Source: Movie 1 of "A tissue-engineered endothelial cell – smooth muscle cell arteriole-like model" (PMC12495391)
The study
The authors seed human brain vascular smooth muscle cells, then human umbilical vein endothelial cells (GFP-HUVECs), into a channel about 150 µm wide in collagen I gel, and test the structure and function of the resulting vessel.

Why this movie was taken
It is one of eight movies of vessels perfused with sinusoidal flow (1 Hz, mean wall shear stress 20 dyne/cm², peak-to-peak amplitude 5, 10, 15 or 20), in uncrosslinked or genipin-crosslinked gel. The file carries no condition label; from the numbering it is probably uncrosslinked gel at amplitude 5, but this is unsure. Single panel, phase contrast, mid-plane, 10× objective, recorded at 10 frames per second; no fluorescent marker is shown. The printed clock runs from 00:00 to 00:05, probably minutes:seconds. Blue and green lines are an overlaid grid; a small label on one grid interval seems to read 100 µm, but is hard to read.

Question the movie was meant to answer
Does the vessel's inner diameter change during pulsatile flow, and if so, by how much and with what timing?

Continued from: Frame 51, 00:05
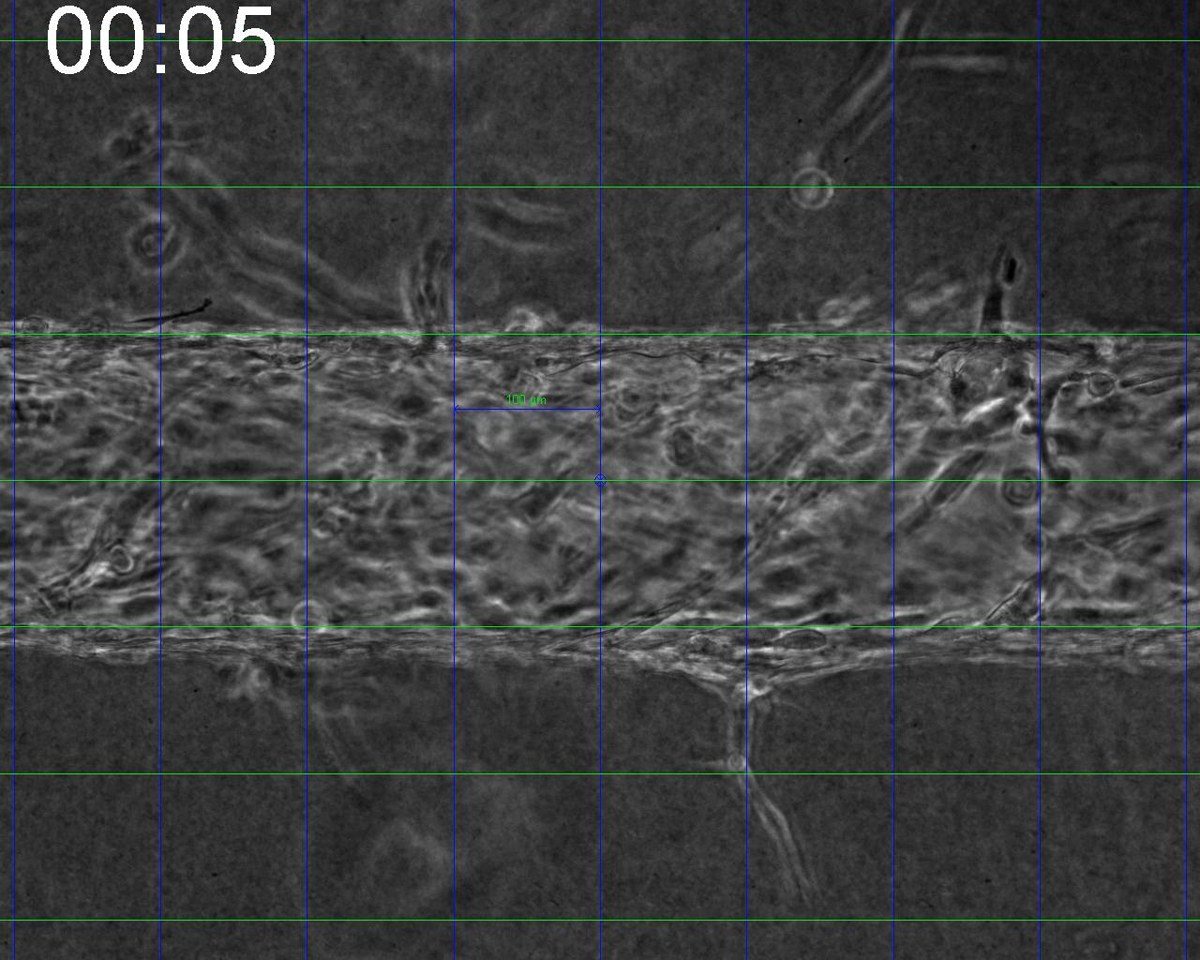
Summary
This engineered arteriole acts as an elastic tube: layered endothelial and smooth muscle cells line a channel in collagen gel, and wall and gel together resist the pulsing pressure. It stretches and recoils once per second, matching the 1 Hz drive, five times up to 00:05 and equally in the five further pulses the file holds to 00:10. Widening began within the first half second of clock 00:00, and new stretches began 1.0 s apart. Each rise took about 0.4 s, the near-still peak about 0.1 s, and the fall about 0.5 s. All pulses, including the first, widened the vessel by about 15–16 µm. At 00:05 the vessel was within 1–2 µm of its 00:00 width, so no lasting stretch accumulated. Gel cells moved less outward than the nearby wall, so collagen shares the strain. Visible attachments held. Passive elasticity is the likeliest mechanism; smooth muscle tone was not tested.

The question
Yes: the diameter changes by about 15 µm per pulse, or 7% of the roughly 210 µm between the wall bands, by the printed 100 µm scale (14 to nearly 19 µm at different places along the vessel). The narrow first 00:00 frame against the wide 00:02 frame shows it most directly. The repetition is clear. The true inner edge is less so, because overlapping cells blur it and the figure follows the wall bands. Delay behind pressure cannot be measured without a pressure or flow trace. Three sister movies show what looks like this same vessel swinging by about 24, 35 and 37 µm, so this is the gentlest of the four, as expected if it is the lowest amplitude. Two movies of a narrower vessel without gel invasion swing by only about 0.8 and 1.4 µm. Those are probably the crosslinked gel, since genipin can stiffen collagen gels greatly (PMC9957210), but no file carries a label.

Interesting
1. Tissue slides along the vessel axis by about 10–13 µm per pulse, nearly as much as the diameter changes, and reaches its turning points about 0.05 s after the diameter does. Wall, branch and specks well out in the gel slide almost alike. The slide grows with the diameter swing in the sister movies and shrinks to about 1 µm in the narrow vessel, so pulse-driven sliding of a soft gel is likelier than stage motion. The lower wall moves farther than the upper (about 8–11 against 6 µm), partly because the vessel shifts about 2 µm sideways. Uneven gel support is probable but untested; beads on the device and at several gel depths would show it.

2. Cells have invaded the collagen, and one branch draws the wall into a cone that survives every pulse. This could be sprouting or muscle-cell invasion under traction; identity is unknown. GFP imaging with smooth muscle actin staining would identify the cells, and cutting the branch by laser would test tension.

3. Many wall cells lie lengthwise or obliquely, whereas smooth muscle in real arterioles wraps circumferentially (PMC8339585). If these are muscle cells, constriction may be weak; confidence is low. Confocal imaging of muscle markers, plus vasoconstrictor tests, would tell.

